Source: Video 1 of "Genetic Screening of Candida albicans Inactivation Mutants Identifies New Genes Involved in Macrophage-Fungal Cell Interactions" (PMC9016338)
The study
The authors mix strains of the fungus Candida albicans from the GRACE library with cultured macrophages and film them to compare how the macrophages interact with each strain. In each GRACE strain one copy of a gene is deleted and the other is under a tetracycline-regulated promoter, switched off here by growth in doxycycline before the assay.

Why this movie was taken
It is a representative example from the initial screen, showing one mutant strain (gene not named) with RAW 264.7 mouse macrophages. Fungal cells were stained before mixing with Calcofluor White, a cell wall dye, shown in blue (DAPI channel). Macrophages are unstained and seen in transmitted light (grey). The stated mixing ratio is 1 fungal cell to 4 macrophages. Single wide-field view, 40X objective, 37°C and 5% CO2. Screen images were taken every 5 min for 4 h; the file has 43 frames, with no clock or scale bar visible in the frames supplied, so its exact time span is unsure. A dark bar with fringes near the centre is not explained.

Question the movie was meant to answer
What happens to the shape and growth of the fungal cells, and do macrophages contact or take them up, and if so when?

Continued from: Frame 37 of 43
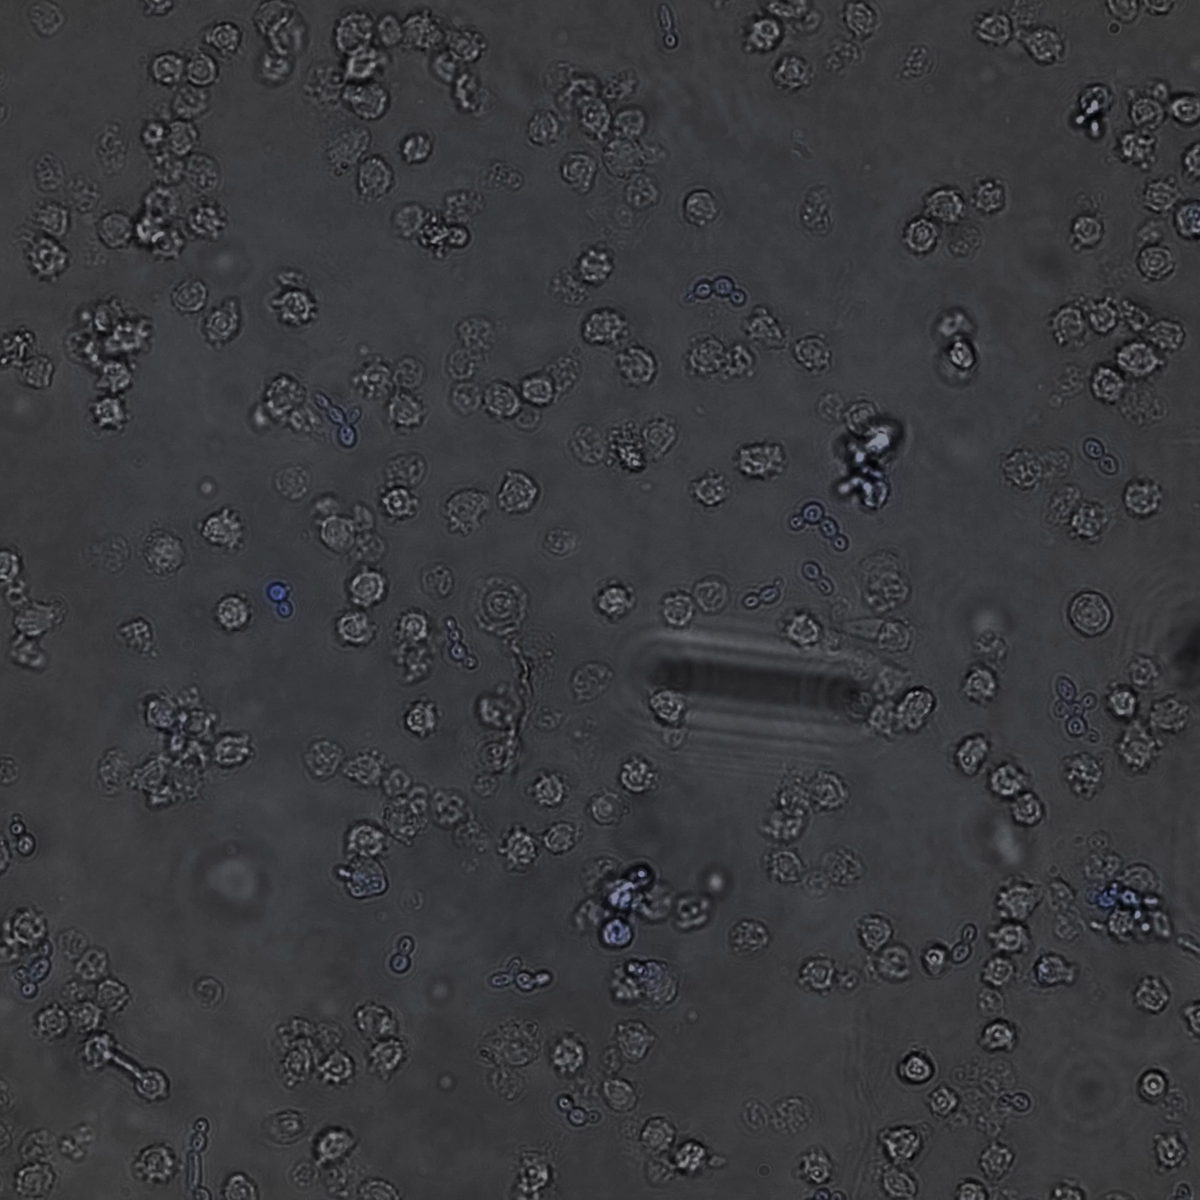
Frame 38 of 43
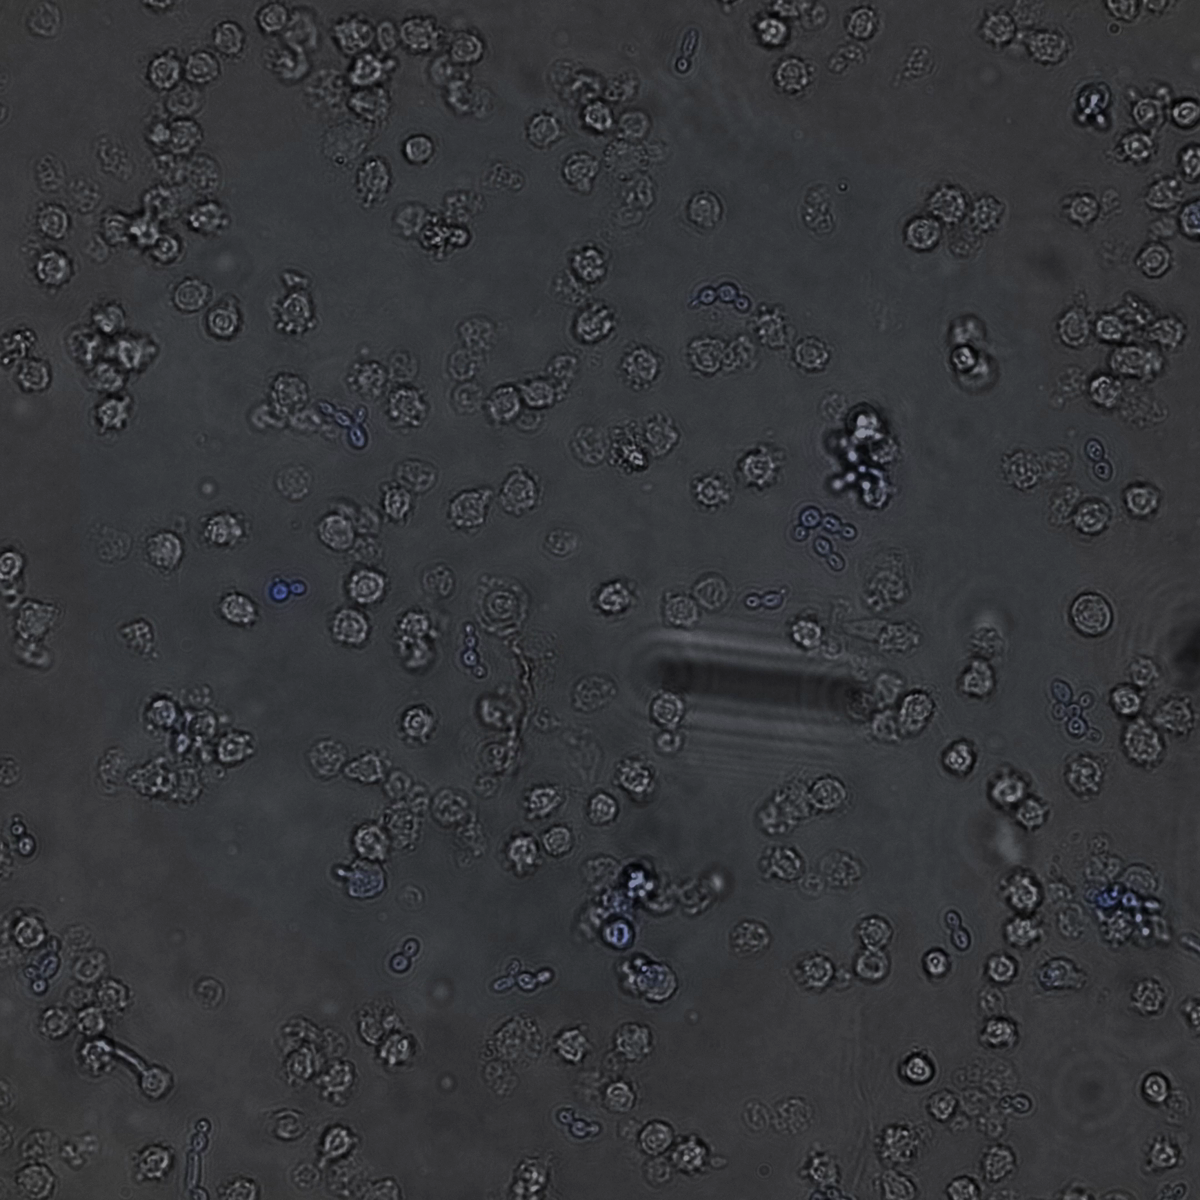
The free *Candida* above the bar have now come together: the two-cell group has moved up against the four-cell group, whose outer arm has swung sideways. They look like one six-cell cluster, but the cells present in the last frame account for all six, so this is collision or loose adhesion, not budding.

The large cluster above them opens again into separate arms between its macrophages, supporting a partial grip on a joined fungus. At upper right, the small group that projected from its macrophage now lies mostly within the cell's outline, which could be early uptake or simply a turn over it. The pair at lower right has come away from its macrophage, so late contacts remain reversible.

Near the lower-left corner, the stained chain held by two macrophages now bows. It is the fungus they have shared since early in the movie, so the bend shows a flexible chain under load, perhaps squeezed or twisted as its holders move.

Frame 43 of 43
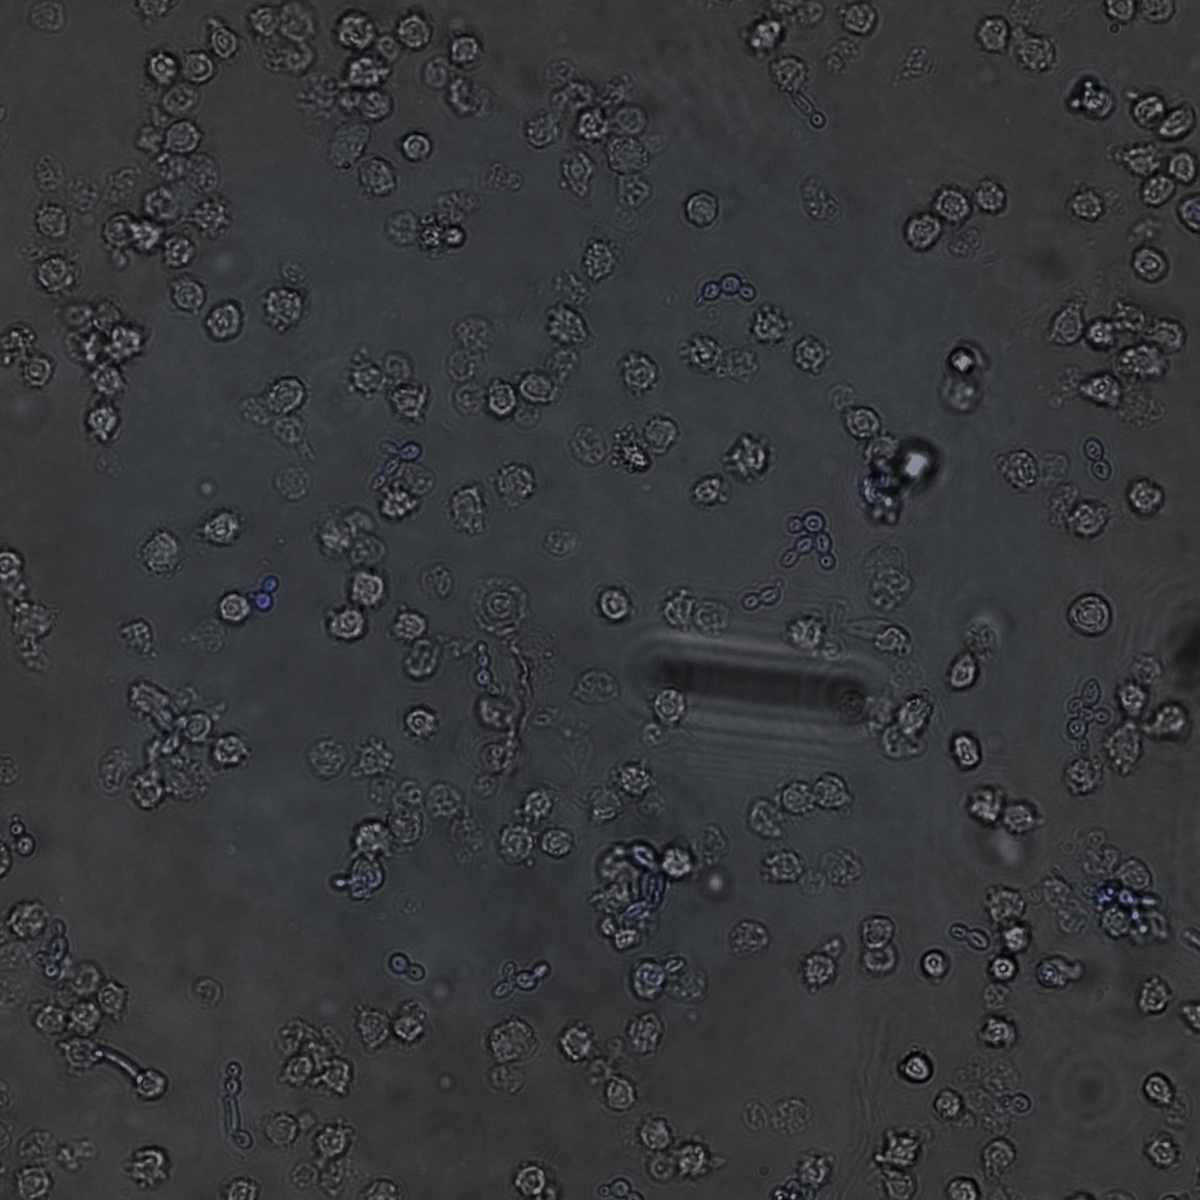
The macrophages end the movie still in partial engagement with a fungus that shows no clear growth. At lower centre, the captured mass abruptly turns, exposing long, Calcofluor-bright cells along the flank of a broad macrophage group. These are old walls seen side-on, not new hyphae, so the distinct round cell I described may have been an elongated cell viewed end-on. Below it, the broken-off end still projects from its own macrophage, as a tip does from the macrophage to the left.

Small targets are better covered. The two-cell yeast taken up early stays as a stained body inside its macrophage, which has pushed out a lobe, and the upper-right group now lies almost wholly within its macrophage's outline. The lower-left chain remains strung between two macrophages.

Above the bar, the large cluster swings from a macrophage that has risen out of focus, still gripped but unenclosed. The six-cell group beside it turns without separating, so the two groups that collided have stuck together.

Three free groups have just met macrophages, probably by drift. If frames are 5 min apart, about 3.5 h without germ tubes supports a growth or filamentation defect; in the study's wild-type movie, hyphae are long by this frame number.

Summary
Macrophages met a *Candida* mutant that stayed as joined budding cells, so phagocyte behaviour drove most of the change. Times assume 5 min per frame. In frames 1-5 (0-20 min), loose, round macrophages touched and lost fungi as both drifted. From frames 5-9 (20-40 min), one macrophage probably took up a two-cell yeast, which stayed inside it to the end, while another stretched along a longer chain near the lower-left corner and came to share it with a neighbour. By frames 12-24 (55-115 min), macrophages had bent the lower-centre and far-right chains and surrounded the mid-left cluster; the lower-centre chain probably lost its end between frames 14 and 17. In frames 30-43 (145-210 min), large clusters were gripped but not enclosed, while a small group at upper right, held since about frame 13, became mostly covered.

The isolated two- and four-cell groups kept the same length and cell number throughout. In other work, macrophages bind wall sugars through receptors such as Dectin-1, and fold and damage filaments, often at septa (PMC8053999). Wild-type *Candida* forms hyphae at 37°C, and does so in this study's own wild-type movie.

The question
Shape and growth: the tracked free fungi kept their budding or short pseudohyphal form, with no germ tubes (frames 1, 12, 30 and 43). The study's wild-type movie and its stained wild-type-like mutant both bear germ tubes by about frame 16, so Calcofluor alone does not explain the lack of growth. Elongated chains seen late came in from outside the field. An unstained rod at the right edge from about frame 19 cannot be identified, but its tip does not advance. Growth hidden inside macrophages cannot be excluded. Because the gene is not named and no undepleted version of this strain is shown, the defect cannot be tied firmly to its loss.

Uptake: macrophages clearly contact fungi, with overlaps already in frame 1. Probable complete uptake of a two-cell yeast occurs over frames 5-9 (20-40 min). Longer chains and branched clusters are mostly held or partly covered. Wide-field overlap cannot separate closed phagosomes from fungi above or below the cell, so uptake remains probable and its timing approximate.

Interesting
1. Size and shape seem to set the outcome. A two-cell yeast disappears into one macrophage within about 20 min, whereas branched clusters left of the lower-centre chain and above the bar keep ends outside for hours. This fits the unsealed phagosomes seen on long filaments in other work (PMC5897098). Confidence is moderate. Separate the clusters by gentle sonication, then compare uptake using an outside-only anti-*Candida* stain and a live actin reporter.

2. One chain is shared by two macrophages. Near the lower-left corner, a stained chain present from frame 1 is held at both ends from about frame 8 to frame 43. The link grows more exposed and finally bows, yet the stained length stays the same, so the macrophages move along it rather than the fungus growing. At lower centre a similar contest may have snapped a chain. Confidence is high that the link is fungal and moderate for breakage. Test with a membrane label, z-stacks and an actin-myosin inhibitor.

3. Free groups stay joined yet gain no cells. Depletion may stop growth and also impair septum separation, although joined cells could simply be arrested buds. Two free groups also collided and stuck around frame 38, so some clusters may arise by adhesion. Confidence is high for absent growth during the movie and low for a separation defect. Test with no-doxycycline controls, viability dye, septum staining and chitinase treatment.

